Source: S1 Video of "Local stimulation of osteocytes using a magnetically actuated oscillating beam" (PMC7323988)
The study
The authors build a device in which a flexible beam of PDMS and magnetic powder sits just above a layer of MLO-Y4 osteocyte-like cells on a collagen-coated glass slide. A 10 mT magnetic field alternating at 1 Hz swings the beam sideways without touching the cells, to apply fluid shear stress locally. The medium contains dextran to raise its viscosity.

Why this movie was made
It is a narrative summary of the paper, opening with a title card and ending with laboratory logos. The caption does not list its segments, so which schematics, simulations or recordings appear, and their layout, is unsure. In the paper's live imaging, cells are loaded with the calcium dye Fura-2 AM, read as the ratio of signals at 340 and 380 nm excitation; cells are imaged for 1-2 min before the field is turned on, then for up to 10 min with the beam oscillating. Playback speed and scale in the movie are not stated.

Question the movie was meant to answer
How does the device work, and does intracellular calcium in the cells change when the beam oscillates, and if so where and when?

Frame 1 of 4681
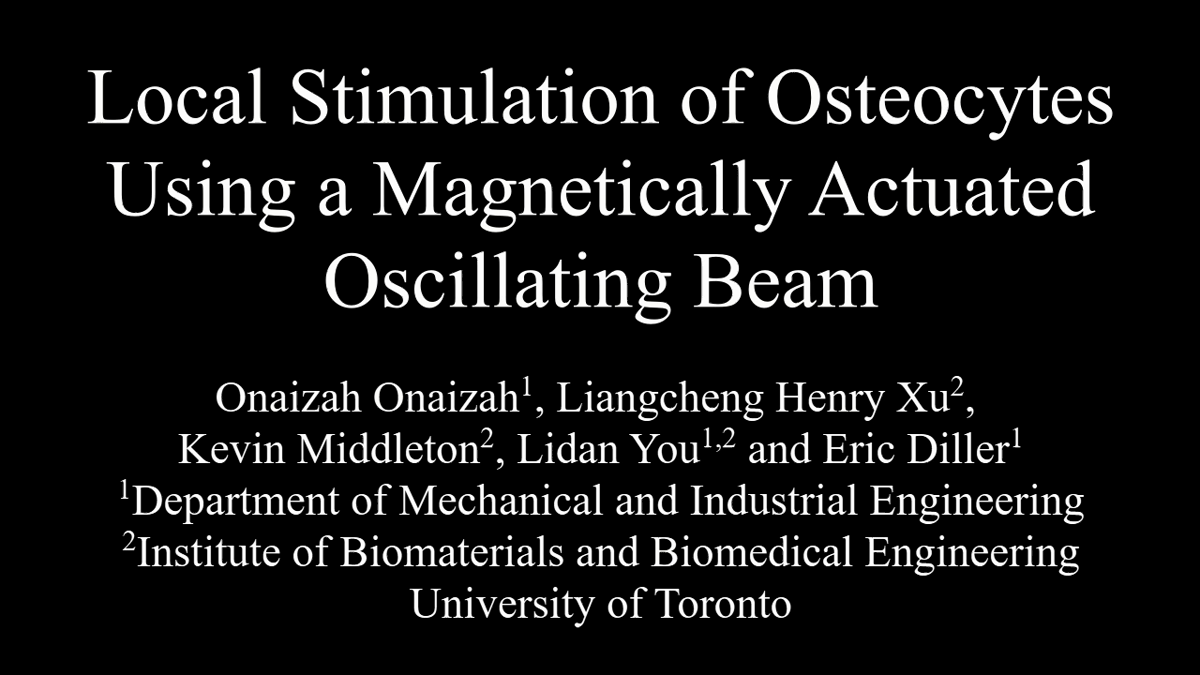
Osteocytes are bone's resident mechanosensors. In living bone they sit in lacunae and reach their neighbours through dendritic processes in fluid-filled canaliculi; loading the bone drives fluid through that network, and the cells are thought to sense the resulting shear and drag through integrin tethers, mechanosensitive channels such as Piezo1, and probably primary cilia. One of the earliest responses is a rise in cytosolic calcium, from entry across the membrane and release from the ER, often amplified by ATP acting on purinergic receptors. ATP and gap junctions can also carry the signal to cells that were not themselves sheared, and later outputs such as RANKL, OPG and prostaglandin E2 help set bone turnover.

Here, MLO-Y4 cells on collagen stand in for that network, and a beam swinging just above them should shear only those nearby, more strongly because dextran thickens the medium. Fura-2's 340/380 ratio, which rises with calcium, can then test whether cells respond, and whether the response stays near the beam or spreads.

No cell is visible yet: the opening frame is a title card announcing local stimulation of osteocytes, so resting calcium, cell health and baseline activity remain unknown.

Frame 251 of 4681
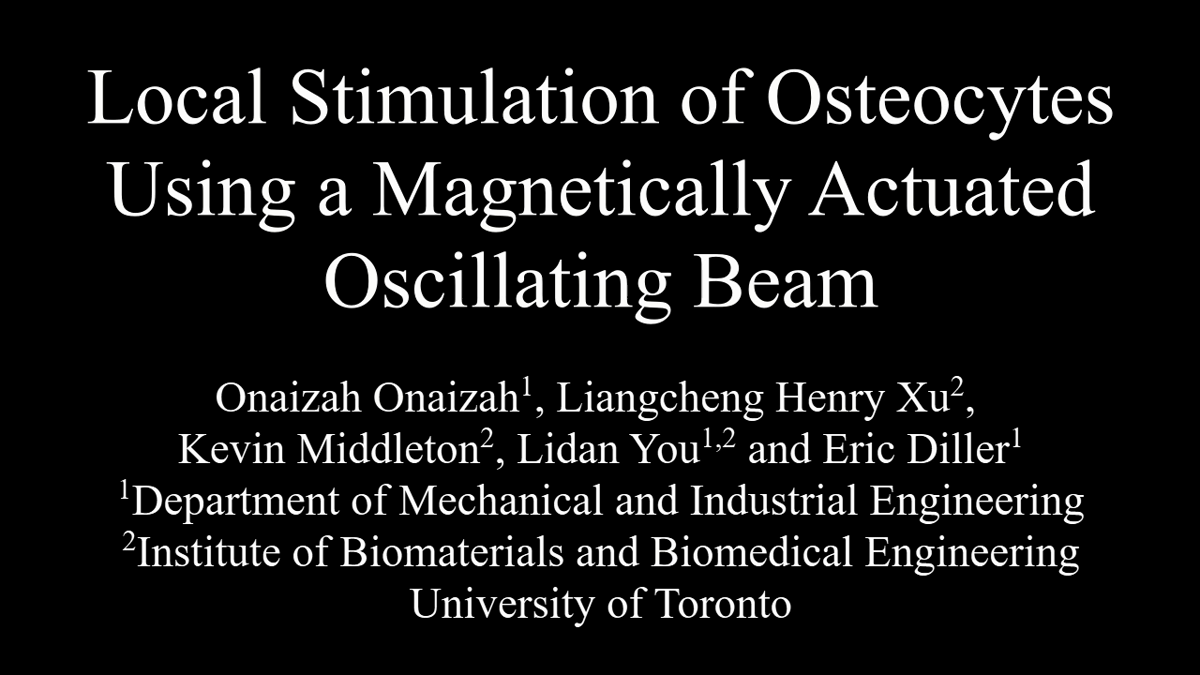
The osteocytes have not yet appeared: the title card is still up, unchanged, so this stretch says nothing about their calcium, at rest or under shear. Nor does it count as any of the 1-2 min pre-stimulus baseline, because no Fura-2 signal is being shown.

That baseline will matter once cells come into view. In other work, cultured osteocyte-like cells can show occasional spontaneous calcium transients, and handling or a medium change can itself set off ATP release and calcium rises. A rise after the field comes on will therefore point to the beam only if the same cells were quiet beforehand, and more strongly if cells far from the beam stay quiet or respond later.

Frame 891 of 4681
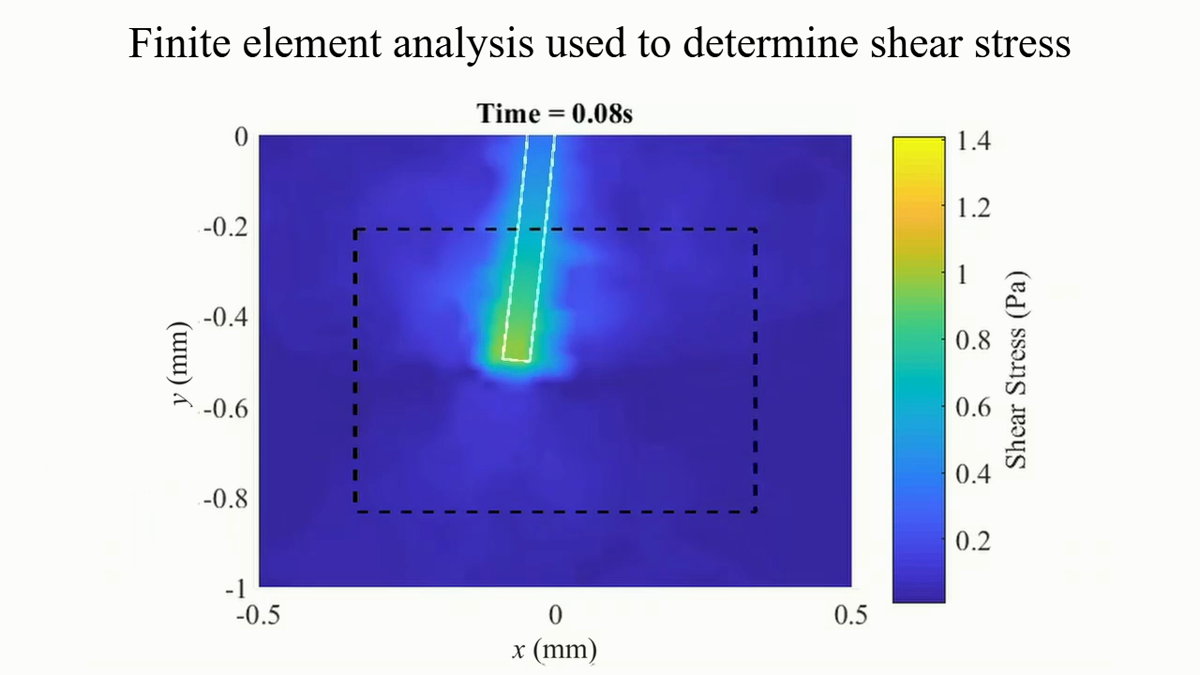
Osteocytes beneath the beam's tip would, by this model, feel about 1 Pa of shear, while those a few cell widths to the side would feel less than about 0.2 Pa. This is a finite element prediction at 0.08 s, not a cell response. The device shown just before explains the geometry: Helmholtz coils around a fluorescence microscope drive a beam whose free part is 1 mm long and 50 µm thick, held a gap *h* above the cell layer, so the fluid carries the force and the beam is meant not to touch the cells. Stress falls along the beam away from its tip, because the free end moves fastest and shears the thin fluid layer hardest.

The predicted peak lies within the roughly 0.8-3 Pa often estimated for osteocytes in loaded bone, so it could plausibly open mechanosensitive channels without injury. As the tip swings, cells in its path should receive repeated pulses rather than steady flow. The dashed box is probably the imaged field; if so, it would include weakly sheared cells for comparison. Calcium rises there would suggest ATP or gap-junction signalling, although the moving fluid could also carry ATP outward.

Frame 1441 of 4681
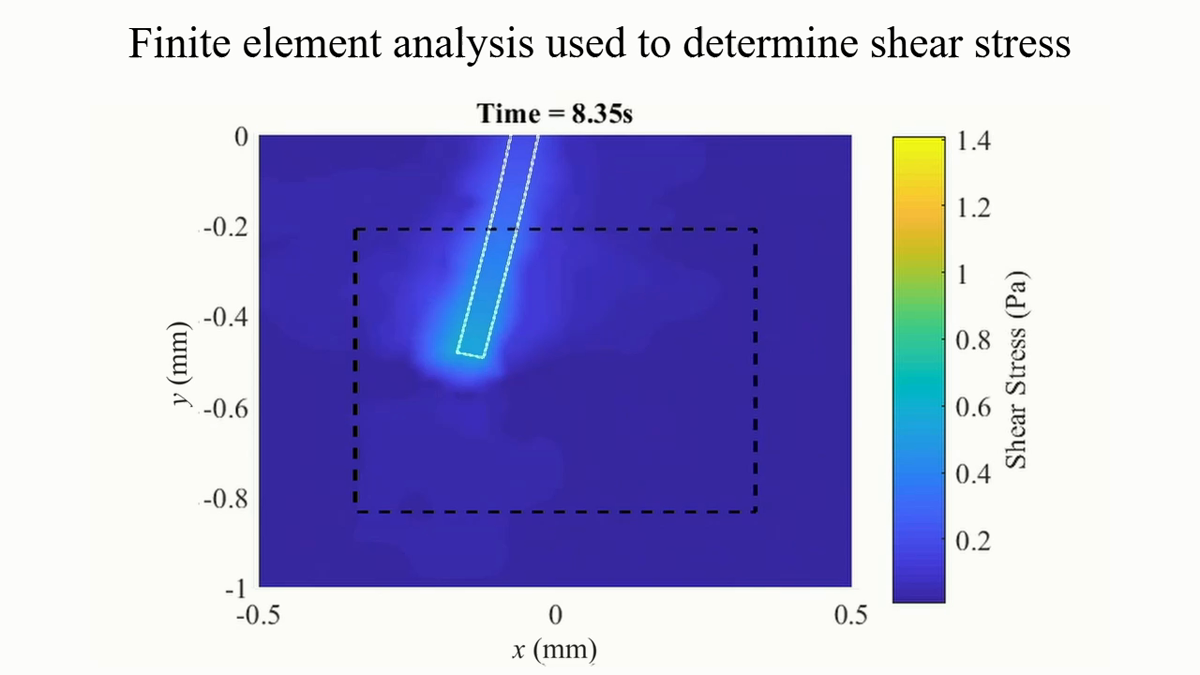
Osteocytes under the swinging tip would get brief, reversing pulses of shear rather than a constant load. In the model, the tip follows a smooth 1 Hz sine, about 0.16 mm to either side, and passes the midline at about 1 mm/s. Stress is about 1.0 Pa as it crosses at 1.52 s and almost nothing near the end of a swing at 4.28 s. The largest pulse, about 1.4 Pa, comes at 6.91 s with the tip nearly 0.1 mm off the midline on its way back. Shear mostly tracks the beam's speed: it collapses when the beam pauses to reverse, even with the tip directly above a cell.

At 1 Hz, cells on the midline should be swept twice per cycle. Mechanosensitive channels such as Piezo1 could open with each pulse, but calcium transients usually last many seconds, so the cells would probably integrate several sweeps. The tip's path spans roughly 0.3 mm, about half the dashed box's width; cells beyond the tip stay below about 0.2 Pa and make the better comparison. No cell response is shown yet.

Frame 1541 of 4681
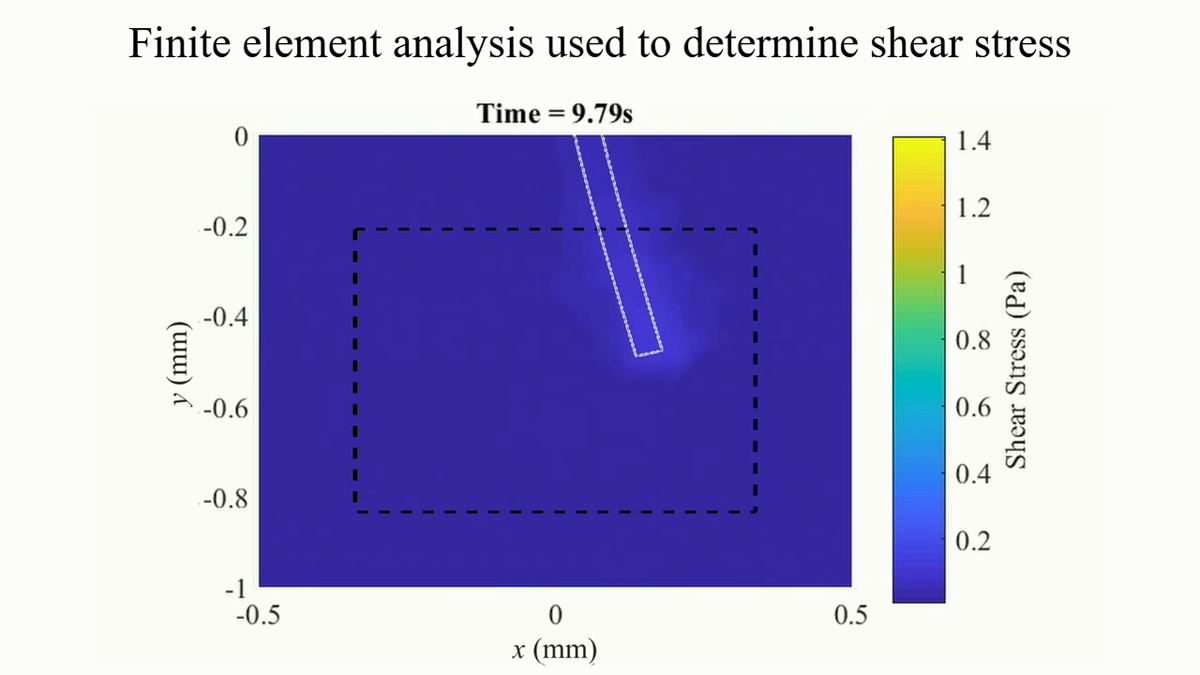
Osteocytes in the beam's path would get evenly timed shear pulses with near-rest between them. Over this stretch of the model, peak shear under the tip reaches about 0.9-1.0 Pa near the midline at 8.59, 9.07 and 9.55 s, roughly one pulse per half second, as expected at 1 Hz. Between passes it drops to about 0.1-0.3 Pa at the ends of the swing, with no sign of build-up. The thin, viscous fluid layer probably stops almost as soon as the beam does, so cells would not be sheared by lingering flow.

The tip is in nearly the same place at 8.35 and 9.31 s, yet shear is about 0.5 Pa at the first, when it is moving faster, and near 0.2 Pa at the second, supporting speed rather than position as the cause. Piezo1 currents inactivate within tens of milliseconds in other work, so these rests could let channels recover and reopen. Cell responses remain unseen.

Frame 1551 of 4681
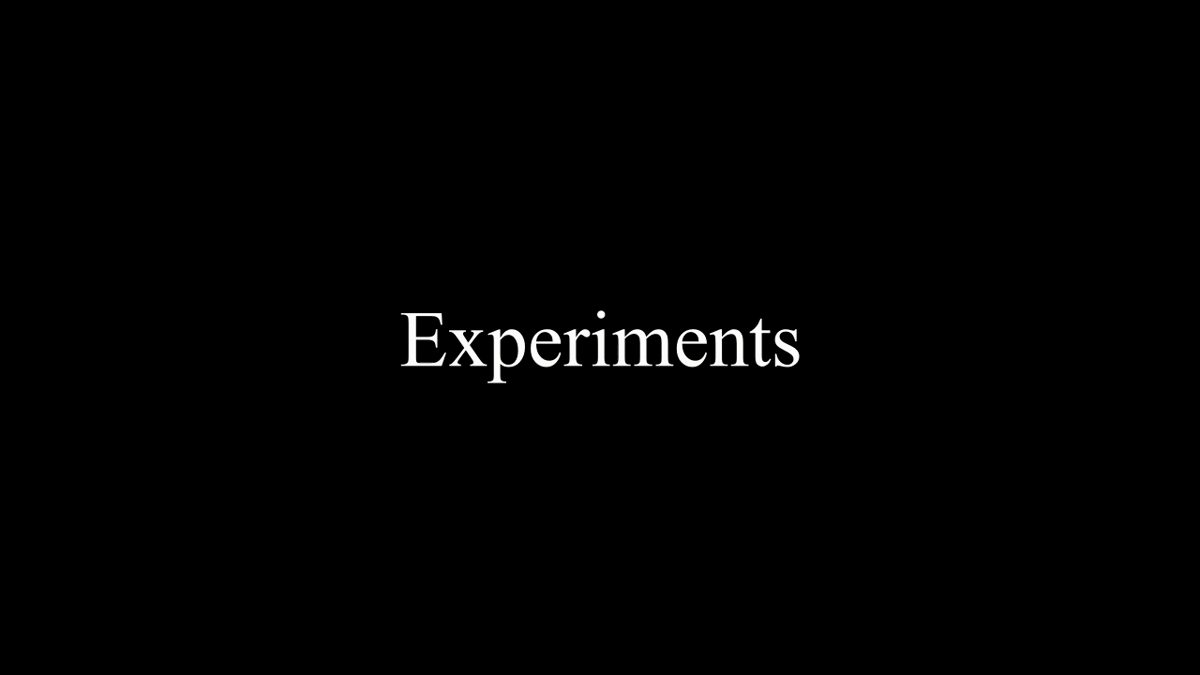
Osteocytes under the returning tip would feel an abrupt shear onset. In the model's last moments, stress beneath the beam climbs from about 0.1 Pa near the end of the swing at 9.79 s to about 1.4 Pa at 9.91 s, while the tip has moved back only about 0.08 mm. The maximum lies about 0.1 mm to one side, so off-midline cells within the tip's path could be stimulated at least as hard as those on it. Speed alone does not explain this peak: the tip keeps to its smooth sine and is slower here, at about 0.8 mm/s, than at the midline, where stress is only about 1 Pa. Reversal of the fluid layer may add to it, but a numerical overshoot in the model is also possible.

Such a steep rise could favour rapidly activating channels such as Piezo1, which in other work respond best to fast-onset stimuli. Cells beyond the tip still get below roughly 0.2 Pa.

The movie then announces the experiments, but no cells are visible, so whether the real osteocytes raise calcium remains untested.

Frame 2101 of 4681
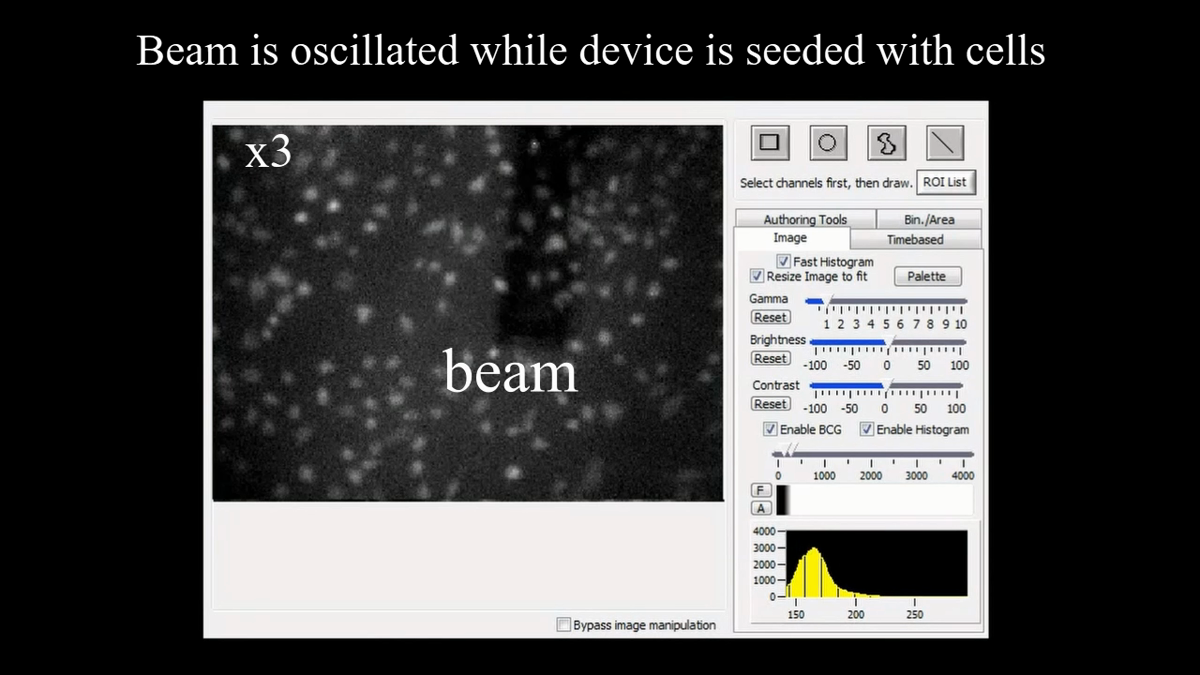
The osteocytes are finally in view and are already being swept: well over a hundred cell bodies hold their positions while the dark free end of the beam swings back and forth across them. Integrin-based adhesion to collagen probably holds them. Their glow is probably Fura-2, which would mean living cells have cleaved the AM ester and kept the dye. Dendritic processes are not resolved, so contacts that could carry a signal cannot be judged.

One fluorescent body beside the tip is an exception. It rides with the beam's edge from one end of the swing to the other, so it is probably a detached cell stuck to the beam, and contact here is not wholly avoided.

A nearby cell starts about a third brighter than the level it settles to and fades over many sweeps, while almost all others stay steady. That could be the tail of a calcium transient, but this is a single intensity image, not a 340/380 ratio.

The beam is caught almost only at two places, about one of its own widths apart, whereas the model's swing spans about six. Unless the camera's timing hides the extremes, real shear is probably weaker than modelled.

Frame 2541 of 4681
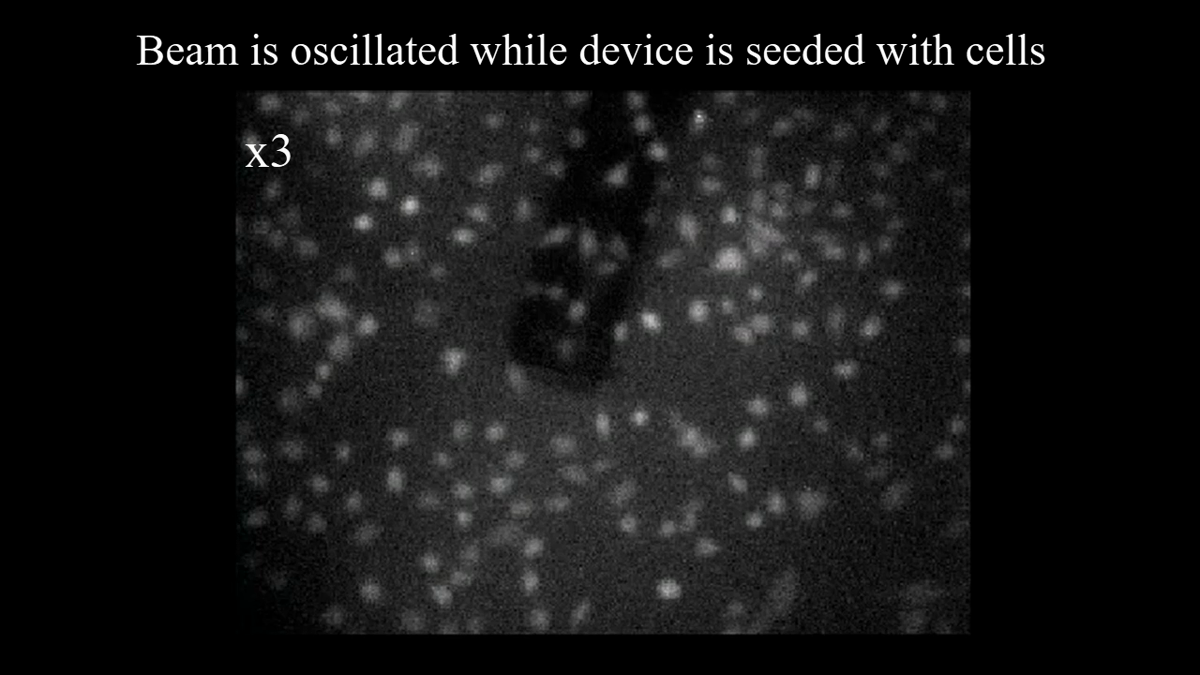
The osteocytes keep being swept, and nearly all stay attached: groups of cells beside and beyond the tip keep their arrangement as it swings several cell widths across them and back. The enlarged view shows the same field, first blurred by focus and then sharp. One cell within the beam's path fails. It holds still through many sweeps, then slips by about its own width, and in the last moments is carried with the beam. Because it was still anchored here but something was already riding the beam in the preceding view, this clip was probably recorded earlier. The beam or the flow beside it can therefore overcome adhesion, so not every cell is loaded by fluid shear alone.

As that cell comes away, a cell a body-length or two from its place brightens by about a third, while more than a hundred others show no such jump. This would fit a calcium response to ATP spilled by a torn or pulled neighbour; in osteoblastic cells, mechanical injury releases ATP that evokes delayed calcium rises next door (PMC6205812). A single event in a single intensity image cannot establish it.

Cells beneath the beam keep most of their own glow above a darker background, so the beam probably lies behind them.

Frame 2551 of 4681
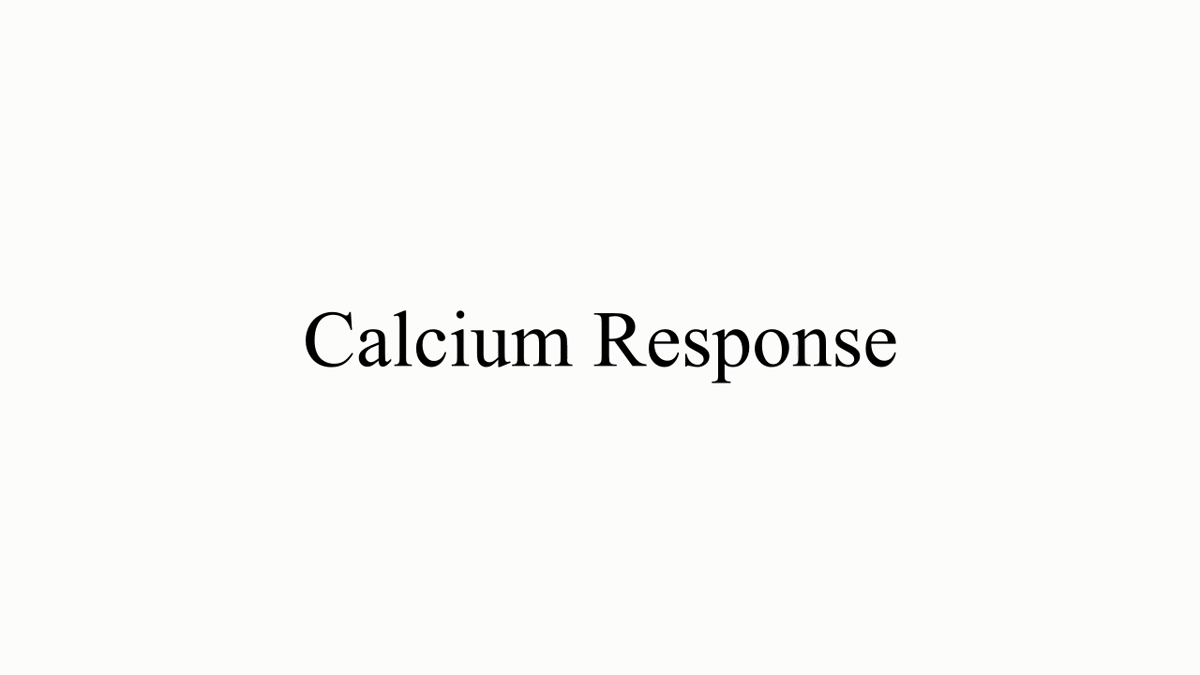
Nearly all the osteocytes were still attached beside and beneath the beam when last seen, with the dislodged one still riding at the beam's edge, but a title card announcing their calcium response now replaces them. No calcium ratio has been shown yet.

The excitation used for that recording is not stated, and Fura-2 brightens at 340 nm but dims at 380 nm as it binds calcium, so a rise could look like fading, or barely show near the dye's isosbestic point. Steady brightness therefore does not prove that a cell was quiet.

Timing should help identify the source of any response that follows. Entry through mechanosensitive channels would probably begin within seconds in sheared cells, whereas ATP- or gap-junction-driven signals should reach distant cells later. Scattered rises unrelated to distance or field onset would fit spontaneous activity better.

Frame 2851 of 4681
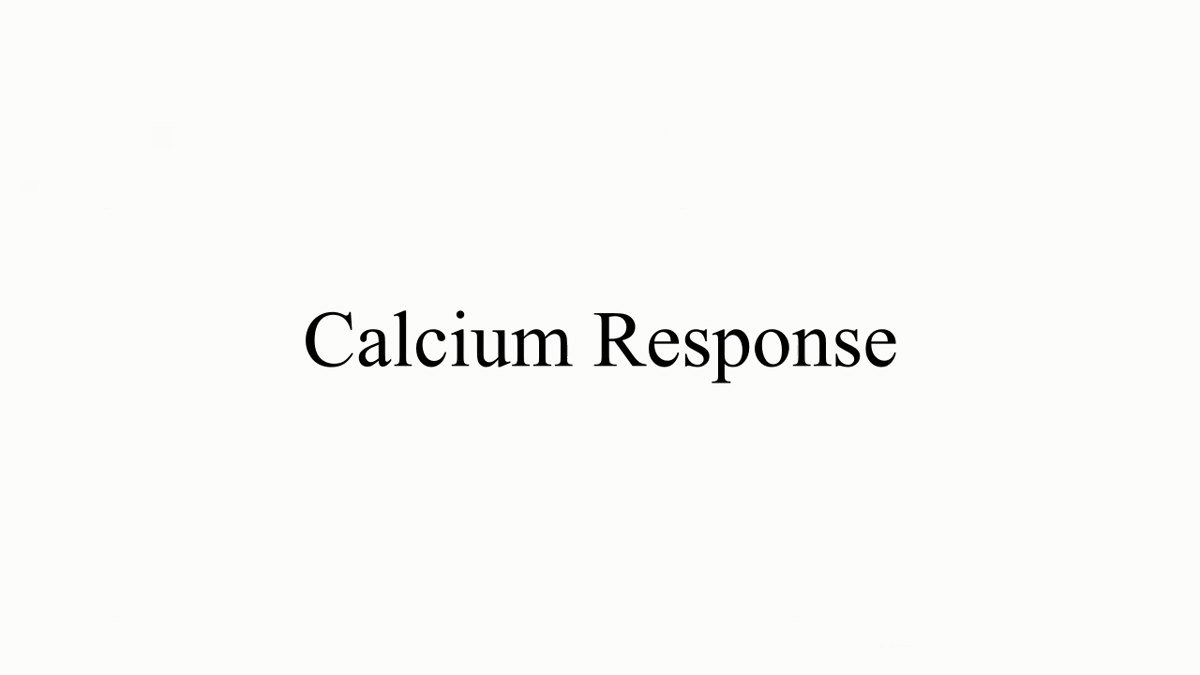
The osteocytes are still out of view behind the same title card, so no calcium signal, resting or shear-evoked, has been shown. The "Calcium Response" heading announces a result but is not evidence of one, and this interval counts neither as baseline nor as time under shear.

When the cells return, the shape of any rise will help separate its sources. In other work, calcium release from the ER through IP3 receptors usually gives a steep spike that falls over tens of seconds as SERCA and plasma-membrane pumps clear it, sometimes repeating as stores refill. A lower, sustained plateau would suggest continuing entry across the membrane. A slow climb that never recovers, or a sudden loss of dye, would raise the possibility of membrane damage by the beam instead of physiological mechanosensing.

